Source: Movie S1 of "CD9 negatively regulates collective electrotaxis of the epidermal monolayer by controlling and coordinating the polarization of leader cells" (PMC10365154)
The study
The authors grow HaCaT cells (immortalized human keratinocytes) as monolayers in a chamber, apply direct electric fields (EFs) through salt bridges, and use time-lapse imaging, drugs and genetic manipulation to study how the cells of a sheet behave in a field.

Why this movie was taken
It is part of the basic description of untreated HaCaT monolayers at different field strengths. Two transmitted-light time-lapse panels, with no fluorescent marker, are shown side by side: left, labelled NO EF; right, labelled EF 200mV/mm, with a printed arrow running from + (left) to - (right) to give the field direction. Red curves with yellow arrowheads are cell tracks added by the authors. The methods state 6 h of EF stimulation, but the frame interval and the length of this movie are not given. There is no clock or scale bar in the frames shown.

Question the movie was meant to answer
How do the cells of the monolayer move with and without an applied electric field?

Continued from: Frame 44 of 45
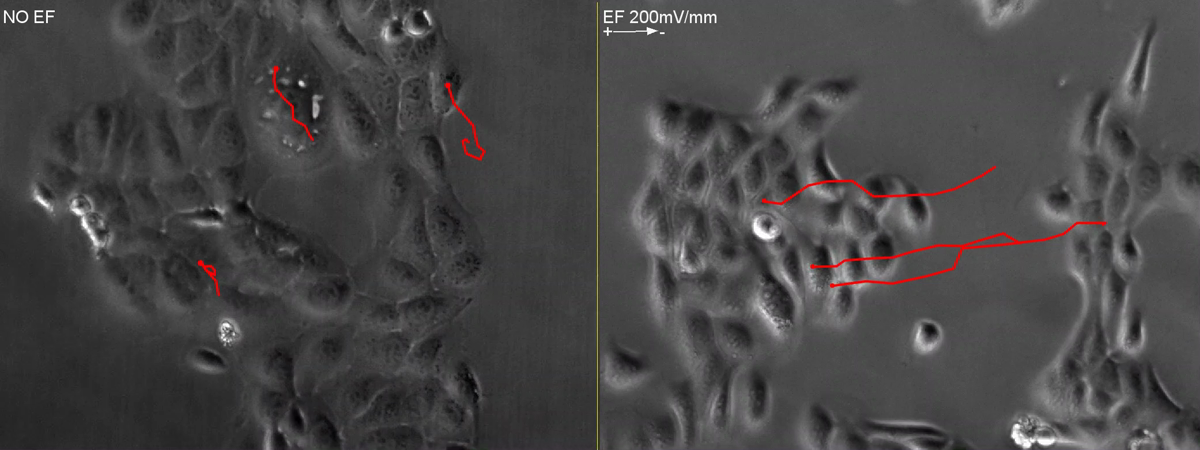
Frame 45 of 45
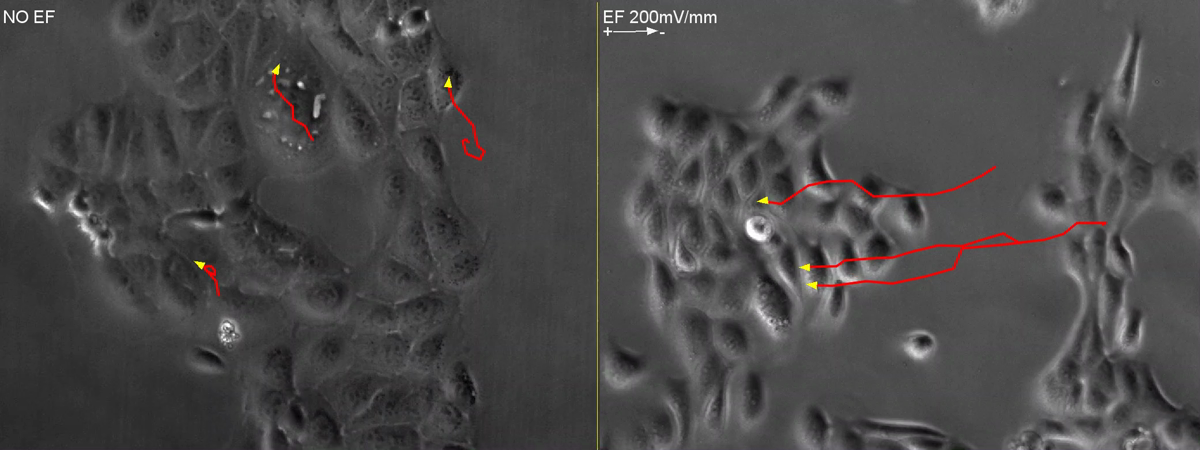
The stimulated keratinocytes finish the movie still migrating toward the anode as a joined group, with no sign of reversing toward the cathode. All three tracks gain a little, and the crowded sphere, still undivided, is carried along while the large granular cell moves about half as far, so it still lags its neighbours. The released trailing cell now shifts obliquely toward the anode with no visible tether. Its own crawling or passive drift of a loosely attached cell could explain this, so towing need not account for all its earlier movement. Beside the cathodal group, the blebbed cell shifts partly out of view with its large, smooth bleb still showing, so it has not respread and is probably a loosely attached dying cell.

The unstimulated tracked cells barely move, and the daughters at their upper margin dim as they begin flattening. Overall, the field accompanies persistent, shared anodal migration, while unstimulated cells move little; cells divide in both panels. One pair of panels cannot show the sensing mechanism.

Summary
HaCaT keratinocytes crawl on integrin adhesions while junctions pass force between neighbours. The movie has no clock, so times are frame numbers. Both panels begin as islands with free edges and no obvious common polarity (frame 1). The stimulated island first compacts without net movement, begins shifting toward the anode by frames 5-7, reaches a nearly constant pace by about frame 10 and keeps it to frame 45. Its cathodal side moves farther than its anodal margin, so the island shortens by roughly a third while translocating, mostly before frame 29; later the front nearly keeps up. Neighbours largely keep their places, consistent with junctional coupling, although one trailing cell stretches and detaches near the end (frames 41-44). Other groups in the stimulated panel shift the same way, so contraction of one island cannot explain the movement. The unstimulated keratinocytes make short local excursions and change shape. Cells divide in both panels, several with conspicuous blebbing at the split (stimulated, frames 15-20; unstimulated, frames 17, 22-27, 29, 31-35 and 42), while one granular unstimulated cell never respreads and probably dies. How the field is sensed, and whether actomyosin tension drives the compaction, cannot be seen here.

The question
With a 200 mV/mm field, joined keratinocytes migrate persistently toward the anode. All three tracks run anodally, and unmarked cells move with them (frames 16, 29, 38 and 45). Without a field, tracked cells move only about a quarter as far, assuming equal scale, and loop or turn; their final displacements do share a mostly perpendicular slant relative to the other panel's field axis. The anodal direction agrees with an earlier study of HaCaT monolayers [PMC7753989] and opposes the cathodal migration reported for singly tracked HaCaT cells [PMC7163358], though another HaCaT study found anodal migration [PMC11763975], so joining alone may not set the direction. The same paper's second movie repeats the anodal movement; there, cells treated with CB, probably the actin inhibitor cytochalasin B, show no net movement in the field, so passive electrical drift is unlikely. The movie clearly answers the question of direction for these islands, but only partly overall: one field strength, three tracks per panel, incomplete monolayers, no polarity reversal and no calibrated speeds.

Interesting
1. The stimulated island's cells turn from lying along the field (frames 1-7) to lying across it (from about frame 23, most strongly near frame 35), and the separate cathodal group shows the same orientation. The unstimulated island shows no such change. The reorientation is clear; its cause, whether field-induced alignment, crowding or edge tension, is uncertain. Compare cell orientation at different densities, with myosin inhibited and after rotating the field.

2. The anodal margin advances less than the cathodal side during most of the movie, and the large granular cell travels only a little over half as far as the cells above it between frames 12 and 45, with neighbours crowded against it (frame 38). I am confident of the shortening and of the lag, less so that the large cell brakes the others rather than merely crawling slowly. Traction-force microscopy and laser ablation of the large cell would test this.

3. The trailing cell stretches, loses its contact and lags as a sphere (frames 41-44). Junctional contact may help sustain anodal movement, but one cell that may be rounding for division is weak evidence, and it later shifts anodally (frame 45). In the vector-control panel of the paper's third movie, a small, separate body of cells ahead of the sheet barely moves while the sheet travels anodally, which points the same way. Compare isolated and joined cells, with and without E-cadherin or calcium, using a mitotic marker.

